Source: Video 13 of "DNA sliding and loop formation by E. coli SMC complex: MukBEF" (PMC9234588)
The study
The author uses TIRF microscopy of purified proteins and DNA, with no cells, to test how MukB, its partners MukE and MukF, and ATP act on DNA.

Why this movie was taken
The file number and the text do not agree, so the exact condition is unsure. The text's video 13 is a plasmid assay on surface MukB, but the frames look like the other assay: 48.5 kbp lambda DNA held by both ends on a PEG-coated coverslip, with buffer flowed in from the side. It is probably one of the tests of fluorescent MukB with MukE, MukF and ATP, perhaps with the EQ mutant (binds but cannot hydrolyse ATP) and possibly a monomeric MukF. Green should be DNA (Sytox orange stain); red should be Cy5-labelled MukB; overlap looks yellow. One small field with a printed clock, 0.0 to 48.0 s, about 0.33 s per frame. The scale bar has no readable length (2 µm in the paper's figures).

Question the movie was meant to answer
Where is the labelled protein relative to the DNA, and how do the protein signal and the DNA shape behave over time?

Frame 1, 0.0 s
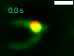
This is a reconstituted piece of chromosome organisation: one lambda DNA molecule, held by both ends and bowed by side flow, with Cy5-labelled MukB and probably MukE, MukF and ATP. MukB is a dimer whose long coiled-coil arms join a hinge to two ATPase heads. MukF, the kleisin, links the heads and recruits MukE, and MukF normally dimerises to pair two complexes. From other work, ATP binding brings the heads together, hydrolysis releases them, and this cycle is thought to let MukBEF load onto DNA and gather it into loops. The experiment asks where MukB sits, and whether it holds, moves or compacts the DNA; the exact protein mix is uncertain.

At time zero MukB is already on the DNA. The two faint arms trace the bowed molecule, and all the obvious MukB lies in one compact focus on one arm, near the bend. Sytox orange is also far brighter there, so much more DNA is packed into that spot than along the arms, probably as loops or bridged segments. A faint DNA stub projects beyond the focus, perhaps a small loop pushed out by flow. MukB is centred slightly to one side of the DNA, which could be channel misalignment. Loading happened before recording, so this frame cannot show how the cluster formed.

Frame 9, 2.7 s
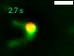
The MukB cluster holds together and stays on its DNA, moving with the molecule as a single unit. Over 2.7 s it jitters back and forth but ends closer to the anchored ends, with a shorter DNA arm between it and the nearer anchor. This could be slack taken up as more DNA is gathered in, but a tethered polymer also recoils through thermal motion or a dip in flow, and the reversals along the way favour fluctuation for now.

The DNA stub is nearly gone by 0.3 s, returns weakly at 0.6 s and is lost again by 1.0 s. It is probably a flexible loop or tail on the knot that flow stretches out only now and then, or that moves in and out of the TIRF layer. By 2.7 s, brighter DNA without obvious MukB extends from the cluster into the other arm. That is either slack DNA bunching as the bow relaxes or the start of looser packing next to the protein; one moment cannot separate them. MukB stays offset to the same side while the cluster moves, which strengthens the misalignment explanation.

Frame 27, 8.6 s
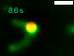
The MukB cluster keeps its grip on the DNA without drawing in measurably more. It dips toward the anchors several times, around 4.0, 5.6 and 6.6 s, with the other arm pulled nearly straight at the last two. Each time it swings back, within 0.3 s after 6.6 s, and by 8.6 s it sits about where it was at 2.7 s, with that arm bowed again. Steady loop extrusion or compaction should shorten the arms progressively; this reversible motion better fits a compact knot carried by a flexible, flow-stretched polymer. Small gains could be hidden by the fluctuations.

The brighter DNA beside the cluster at 2.7 s has shrunk and the other arm is continuous again, so it was probably bunched slack rather than the start of new packing. MukB stays on the same side of the packed DNA throughout, again favouring misalignment.

A single persistent focus suggests many MukB complexes bridging DNA together, but individual molecules could still exchange or cycle ATP unseen. A DNA signal at the field edge, without obvious MukB, brightens abruptly at 8.3 s and is probably a neighbouring molecule.

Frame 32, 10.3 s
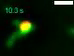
The MukB cluster keeps its hold on the DNA but is now closer to the anchored ends, and both visible arms are shorter. Most of the retreat comes in the first 0.3 s, followed by a slower, uneven drift. A single quick recoil is more typical of a tethered polymer losing tension than of motor-like reeling. The longer arm supports this: it straightens, bows slightly again at 10.0 s, then by 10.3 s curves the opposite way, against its earlier bow. Flow drag is therefore probably weak enough for thermal motion to set the arm's shape.

Real compaction is still possible, because slack could have been gathered into the cluster, whose signal looks too saturated to show a gain in DNA. The test is whether the arms lengthen again, as they did after 5.6 s.

Faint DNA reappears beyond the cluster, possibly another small loop, with no obvious MukB. MukB neither spreads along the arms nor visibly leaves, so the bridged knot persists whatever individual complexes are doing.

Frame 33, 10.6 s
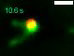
The tethered DNA springs back out, carrying the MukB cluster away from the anchors by about a third of the scale bar in a single 0.3 s step. Both arms lengthen, and the longer one loses most of its reversed curve. This is the test set in the last note, and it favours elastic recoil: at least much of the apparent shortening was slack, which thermal motion or flow has now pulled out again. A stable gain in packed DNA should have kept the arms short. Bridges could instead have slipped and released DNA, but the knot remains compact and bright with MukB still on it, so a large release is unlikely; saturation could hide a small one.

The faint DNA beyond the cluster has nearly gone, so it too was probably a brief fluctuation. MukB still lies on the same side of the packed DNA and neither leads nor trails it through this fast step, as expected if a fixed channel offset, and not a delay between exposures, separates the two signals.

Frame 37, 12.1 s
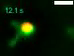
The MukB cluster stays locked to its packed DNA while the tethered molecule keeps fluctuating. It drifts toward the anchored ends until 11.4 s, swings back out by 11.7 s, then retreats again by 12.1 s, ending about a fifth of the scale bar closer to the anchors and shifted toward the farther one. The longer arm is nearly straight at 11.0 s, bulges outward at 11.4 s, and by 12.1 s bends inward. These reversals, within a fraction of a second, again fit slack redistributed by thermal motion or uneven flow better than steady reeling by MukBEF.

At 12.1 s the arms seem to meet on the anchor-facing side of the cluster, as if the knot hangs off the DNA path. That would suit a bundle of loops gathered at a shared base, but blur could also produce it. The knot looks wider along the flow direction in both signals, probably from rotation, stretching or movement during exposure. Neither MukB spreading nor lasting DNA release is evident.

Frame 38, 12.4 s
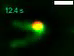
The tethered DNA snaps back into an open bow, carrying the MukB cluster away from the anchors by just over half the scale bar in 0.3 s, the largest single step noted so far. Both arms lengthen together, and the longer one goes from bent inward to bowed outward. This again shows that much of the earlier shortening was recoverable slack, not DNA permanently reeled in by MukBEF. At the field edge, the neighbouring DNA signal also shifts the same way, mostly out of view, so a shared pulse of flow probably pulled on both molecules, although one coincidence is weak evidence.

The MukB knot survives this pull as one compact focus, without visible MukB trailing along the arms, so its DNA contacts withstand at least this drag. The arms now join it at separate places, near the bend, which weakens my 12.1 s suggestion that it hangs off a shared loop base; slack or blur explains that better. A small DNA release remains possible.

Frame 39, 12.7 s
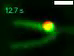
The tethered DNA keeps extending, carrying the MukB knot another half scale bar or slightly more away from the anchors in 0.3 s. Together, the last two steps cover about one scale bar. Both arms lengthen, and the longer one now sweeps around a clear bend to join the knot. Further slack has therefore been recovered, most simply by flow or tension, which again argues against lasting reeling by MukBEF.

A third DNA strand now appears without obvious MukB, running in line with the flow from beside the knot to the field edge, nearly a scale bar beyond the bend. Its arrival with the pull suggests DNA attached at the knot, either a bridged loop or a tail, that flow has straightened; a neighbouring molecule overlapping by chance is still possible. In another recording of this study, a compact knot on side-flowed DNA repeatedly opens into such a Y shape and folds up again.

The arms also look brighter and more continuous, although simple stretching should dilute the stain. The DNA may lie closer to the coverslip, where TIRF illumination is stronger, or blur less; release of packed DNA from the knot is possible, but its saturated signal cannot test that. MukB remains one compact focus, so its bridges probably outlast this pull too.

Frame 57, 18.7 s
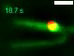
The DNA now settles into a sustained, extended state, with the MukB knot still gripping it. The free bend moves about a quarter of a scale bar outward by 13.7 s and the knot about half as far. Both creep farther until about 15.6 s, then nearly stop. The large reversals fade, so flow or tension is probably steadier and most accessible slack has been pulled out. There is no sign of progressive reeling by MukBEF.

Free DNA now forms the apex, with the knot behind it on the shorter arm. Most of the new visible length is therefore on the far side of the knot. Recovered slack explains this most simply, but DNA slipping through or out of the knot could contribute, and its saturated signal cannot exclude that. MukB shows no obvious spreading onto the bend, so its bridges appear to withstand several seconds of drag, although individual complexes could still exchange.

The third strand beyond the knot stays straight along the flow for as long as the arms stay extended, so it is no momentary flicker. It does not clearly follow the knot's small sideways movements here, so this interval alone cannot tell an attached loop or tail from an overlapping neighbour.

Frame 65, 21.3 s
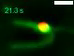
The extended state ends as the tethered DNA recoils, carrying the MukB knot toward its anchors. The knot and bend only wobble until 20.4 s; the knot swings away from the longer arm at 20.7 s, and then both move back quickly. By 21.3 s the knot is almost half a scale bar and the free bend just over half a bar closer to the anchors. The bend makes most of its retreat in one step to 21.0 s, while the knot covers more in the step after. That order suggests that tension fell and the unpacked DNA relaxed before the knot followed, most simply because flow weakened. MukBEF drawing in DNA could also shorten both arms, so re-extension is again the test.

MukB remains one compact focus. A very weak MukB-like tint at the bend is too close to background to establish spreading.

The third strand beyond the bend also loses its reach: at 21.0 s it no longer runs evenly to the field edge, and by 21.3 s its outer part has thinned and faded. Collapsing together with the arms favours DNA attached at the knot, although a shared drop in flow could also pull back a neighbour.

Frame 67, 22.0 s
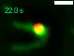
The tethered DNA keeps recoiling, and the MukB knot rides back with it by another quarter of a scale bar. The free bend retreats about a third of a bar, nearly all of it by 21.6 s, and then roughly holds, while the knot continues back. Meanwhile the knot swings away from the longer arm and then toward it. Unpacked DNA relaxing ahead of a heavier knot, with sideways thermal wobble, still fits falling tension better than steady reeling by MukBEF, but re-extension has not yet tested this.

The third strand shortens to a stub joined to the knot at 21.6 s and is gone by 22.0 s, leaving a separate weak spot at the field edge. A strand that draws back into the knot is most simply a loop or tail attached there, recoiling as the drag on it falls; the spot that stays behind is probably a separate neighbour.

MukB stays compact, while DNA brightens slightly on the bend-facing side, probably slack bunching plus the channel offset.

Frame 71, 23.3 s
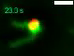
The tethered DNA keeps losing extension, and the MukB knot moves about another quarter of a scale bar toward the anchors, with a brief outward reversal at 22.6 s. The knot also swings away from the longer arm, back, and away again. This stop-and-start, sideways motion still suits thermal wobble under weakened tension better than steady reeling by MukBEF.

The free DNA bend that lay ahead of the knot has collapsed: the longer arm forms a corner at 22.6 s, then by 23.3 s angles almost directly into the knot, which leads the molecule again. The visible DNA gained on that side by 18.7 s has therefore largely gone back, making lasting slippage out of the knot less likely. It could be coiled as slack or newly gathered by MukBEF; only re-extension will tell.

DNA without obvious MukB now forms a clearer bright lobe on the knot's longer-arm side, probably bunched slack, made more obvious by the fixed offset between the two channels. MukB itself remains one compact focus.

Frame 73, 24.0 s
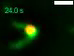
The tethered DNA relaxes further, and the MukB knot swings sideways toward the longer arm. The knot barely moves until 23.6 s, then within 0.3 s shifts about a quarter of the scale bar, more across the molecule than toward the anchors. The shorter arm mainly pivots about its anchor while shortening a little. Such a sudden swing suits a knot wobbling on a slack tether better than steady reeling by MukBEF.

The gap between the knot and the far anchor shrinks, and the longer arm looks thicker and brighter, especially near its anchor. Some of its slack is therefore probably coiled in the arm itself rather than gathered into the knot, although DNA moving closer to the coverslip would also brighten it.

MukB keeps nearly the same displacement from the packed DNA through this fast swing, and the MukB-poor DNA lobe persists beside it. A fixed misalignment plus bunched slack therefore accounts for the pattern without any change in how MukB holds its DNA. MukB stays in one compact focus.

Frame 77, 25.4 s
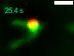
The MukB knot wobbles back across the molecule while the tethered DNA regains a little extension. The knot swings away from the longer arm by 24.3 s, partly returns by 24.6 s, then swings away again. Between 25.1 and 25.4 s it also steps outward by roughly a sixth of the scale bar. The longer arm again curves around a bend to reach it and looks thinner than at 24.0 s, so slack coiled in that arm has probably been paid out. This begins to pass the re-extension test and again argues against lasting reeling by MukBEF, although the recovery is still small.

MukB keeps about the same separation from the packed DNA through the first swings and is most separated at 25.4 s, when MukB-poor DNA trails toward the longer arm. A fixed channel offset plus slack bunched on that side explains this, without MukB shifting along the DNA.

Very faint DNA reappears just beyond the knot, perhaps a brief extension of the same loop or tail, and the field-edge signal brightens. MukB remains one focus.

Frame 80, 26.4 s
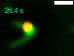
The tethered DNA gives up its brief re-extension, and the MukB knot recoils with it. The knot first swings toward the longer arm, edging slightly outward by 25.7 s. It then retreats about a third of the scale bar toward the anchors by 26.4 s, fastest in the first step. The longer arm forms a sharp elbow, which moves inward before the arm straightens into a slanted path. This bend, changing within a second, suits slack shifting through a loosely held polymer, although reeling by MukBEF could contribute. The recovery at 25.4 s was therefore too short-lived to settle the re-extension test.

The shorter arm fades as it shortens, probably from moving away from the coverslip or blurring. The faint DNA beyond the knot has gone by 26.4 s, again as if a small loop or tail had folded back.

MukB-poor DNA now also flanks the knot's outward side. DNA bunching there as the molecule slackens would explain it, perhaps including the folded loop or tail. MukB remains one focus.

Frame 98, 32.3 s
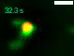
The tethered DNA stays relaxed for about 6 s, with the MukB knot wobbling around one position rather than moving steadily toward the anchors. The knot's swings span about a third of the scale bar across the molecule and as much along the flow, and it ends almost where it was at 26.4 s. Continued reeling by MukBEF should have kept shortening the arms, so this plateau argues against it. It cannot rule out DNA gathered earlier and now held, because the full extension seen at 18.7 s has not returned.

The longer arm keeps changing shape: it curves outward at first, bends inward around 28.3 to 29.3 s, then is almost straight at 31.3 s. By 32.3 s its DNA forms a thick patch near the far anchor, joined to the knot by only a very faint stretch. Slack probably coiled there while the rest blurred or left the TIRF layer; a break is possible but unproven.

MukB remains one focus, so its DNA contacts persist in this slack state.

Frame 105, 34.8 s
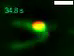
The tethered DNA re-extends, carrying the MukB knot with it and giving the clearest answer so far to the re-extension test. After wobbling without net gain until 34.1 s, the knot moves about a quarter of the scale bar outward by 34.4 s, swinging away from the longer arm, then nearly half a bar more by 34.8 s. Both arms lengthen, so much of the relaxed state's shortening was recoverable slack. MukBEF may still hold some extra DNA, since this is one moment of extension and the packed signal is saturated.

The longer arm joins the knot continuously at 32.7 s and again at 34.8 s, now around an open bend, so the break I considered at 32.3 s did not happen. A DNA stub emerges again beyond the knot as the pull begins, like the stub seen at 21.6 s. This fits the same loop or tail, still attached at the knot and starting to be drawn out.

MukB remains one focus through the pull, so its DNA contacts probably hold.

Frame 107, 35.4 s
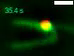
The tethered DNA keeps extending, and the MukB knot rides out about another two-fifths of the scale bar. Most of that comes by 35.1 s, when the free bend jumps by about half a bar and then nearly stops while the knot follows more slowly. Unpacked DNA responding before a heavier knot fits returning flow or tension. Free DNA again forms the apex ahead of the knot, as at 18.7 s. This second moment of extension strengthens the case that the relaxed state mostly stored recoverable slack and was not lasting reeling by MukBEF.

The shorter arm brightens as it lengthens, probably because it lies closer to the coverslip or blurs less, though DNA released from the knot could contribute. MukB stays in one focus, which narrows along the flow as motion slows, so its broader form at 34.8 s was probably motion blur and not loosening.

The stub beyond the knot grows into a longer strand, its tip moving out farther than the knot does, and by 35.4 s it reaches the field edge. Growing out from the knot as the pull returns, and having drawn back into it at 21.6 s, it is most simply a loop or tail attached there, unfurled and refolded by changing drag.

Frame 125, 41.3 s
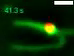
The tethered DNA settles into a second sustained extended state, with the MukB knot still gripping it. The knot moves about a fifth of the scale bar outward and slightly less toward the longer arm. The free bend moves about two-fifths of a bar, and both nearly stop by about 38 s. As in the 18.7 s state, most slack has probably been pulled out under steady flow or tension, leaving free DNA as the apex. Returning to this shape after full relaxation is the strongest evidence yet against lasting reeling by MukBEF, although a small retained gain could hide in the saturated knot.

The bend fades at 38.4 s, returns brightly at 38.7 s folded in beside the knot, and reopens by 39.0 s. It probably left the TIRF layer briefly and did not break, and the fold shows that the free DNA still fluctuates under drag. MukB stays one focus, without visible spreading.

The third strand beyond the knot persists and tends to shift sideways with it, out, back and out again. That supports an attached loop or tail, though shared flow could couple two molecules.

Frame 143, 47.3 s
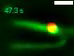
The MukB knot keeps its grip through the second extended state and creeps slowly outward, ending about an eighth of the scale bar farther from the anchors with small sideways swings. The free bend's reach barely changes, so the visible part of the shorter arm lengthens slightly while the knot edges toward the bend. Residual stretching explains this most simply. The knot slipping along its DNA, or paying some out, is possible, but steady reeling by MukBEF would not lengthen that arm.

The longer arm still fluctuates: it straightens and swings toward the knot at 45.3 s, rounds out by 46.3 s, then forms a corner by 47.3 s. The stretch joining it to the knot fades, probably by leaving the TIRF layer.

The faint DNA beyond the knot keeps swinging sideways, mostly in step with the knot and often farther, strengthening the attached loop or tail reading. MukB stays in one focus without visible spreading, as expected of durable DNA bridging, though exchange of individual complexes would be invisible here.

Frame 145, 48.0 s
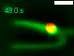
The tethered DNA stays extended to the end of the recording, with the MukB knot wobbling and still gripping it. The knot swings slightly away from the longer arm by 47.7 s and back by 48.0 s, ending less than a tenth of the scale bar closer to the anchors. That is within the fluctuations seen throughout, so it does not indicate reeling. The longer arm's corner rounds into an open bend, and its faint stretch again joins the knot visibly, supporting a brief exit from the TIRF layer and not a break. The faint DNA beyond the knot follows the sideways swing, as an attached loop or tail would, though shared flow remains possible.

Over 48 s, MukB remains one focus on packed DNA while the arms repeatedly shorten and recover. That best fits a durable, probably bridged knot on an elastic tether, without evidence of progressive loop extrusion. Slow or small compaction, molecular exchange and ATP cycling remain unresolved, especially with the protein mix uncertain.

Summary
MukB, probably working with MukE, MukF and ATP, holds part of a doubly tethered lambda DNA molecule in a dense knot. In other work, ATP binding and hydrolysis engage and release the heads of SMC complexes as they load onto and bridge DNA. Here the knot already exists at 0.0 s, so its assembly is unseen.

The knot moves with the tether. The DNA shortens by 12.1 s, then springs out in two steps by 12.7 s and stays extended until about 20.4 s. It recoils through 22.0 s and remains slack from 26.4 to about 34 s. It re-extends from 34.1 s and settles near 38 s. By 48.0 s the knot lies about four-fifths of a scale bar farther from its anchors than at the start.

A third DNA strand streams out beyond the knot in both extended states. It draws back into the knot at 21.0 to 22.0 s and grows out of it again at 34.8 to 35.4 s, so it is probably attached there.

MukB remains one compact focus throughout. Elastic slack released and recovered under changing flow or tension explains the shape changes better than continuous reeling by MukBEF, whose knot probably persists through many DNA bridges.

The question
The movie answers the question partly. It is clear on location: at 0.0, 12.1, 22.0, 32.3 and 48.0 s, MukB overlaps the densest DNA in one focus, with none obvious along the arms. Its slight sideways offset is the same whether the knot is still or moving fast, so it is probably channel misalignment. It is also clear on behaviour: the focus persists for 48 s while the DNA shortens and recovers (compare 12.1 with 12.7 s, and 32.3 with 34.8 to 48.0 s). Progressive compaction is not seen.

How the knot formed, whether individual MukB molecules exchange, and whether ATP hydrolysis matters are unanswered. A small compaction could hide in the saturated knot. Without the confirmed protein mix, the movie cannot assign roles to MukE, MukF or the mutant.

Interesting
1. In the extended states the anchor-to-knot arm matches the longer arm near their anchors but brightens steadily toward the knot, to about three times the longer arm at 48.0 s. It may contain folded-back DNA or lie nearer the coverslip close to the knot. SYTOX Orange binding depends on DNA tension (PMC4557362), but tension should be highest at the anchor, so tension alone does not fit. I am fairly sure of the gradient but not its cause. Unsaturated imaging, a non-intercalating label and controlled flow could separate these.

2. The third strand could be a loop held at its base by the knot, a tail, or a second DNA molecule captured by it. Its collapse and regrowth with the pull, and its sideways swings with the knot late on, make me fairly confident that it is attached. Which of these it is remains open: it is only slightly brighter than the longer arm, where a two-stranded loop should be nearly twice as bright unless it lies higher in the TIRF layer. In another recording of this study, a knot opens into a stub about twice as bright as its arms, as a loop should. A wider field, flow reversal and DNA with a marked site would test it.

3. MukB stays concentrated in one knot while the arms show no obvious MukB. Cooperative recruitment or self-bridging could cause this, but so could an aggregate present before recording. My confidence in the pattern is high, but low in the mechanism. Imaging assembly, counting bleaching steps, two-colour exchange, salt washes and ATP removal or EQ comparisons would help.

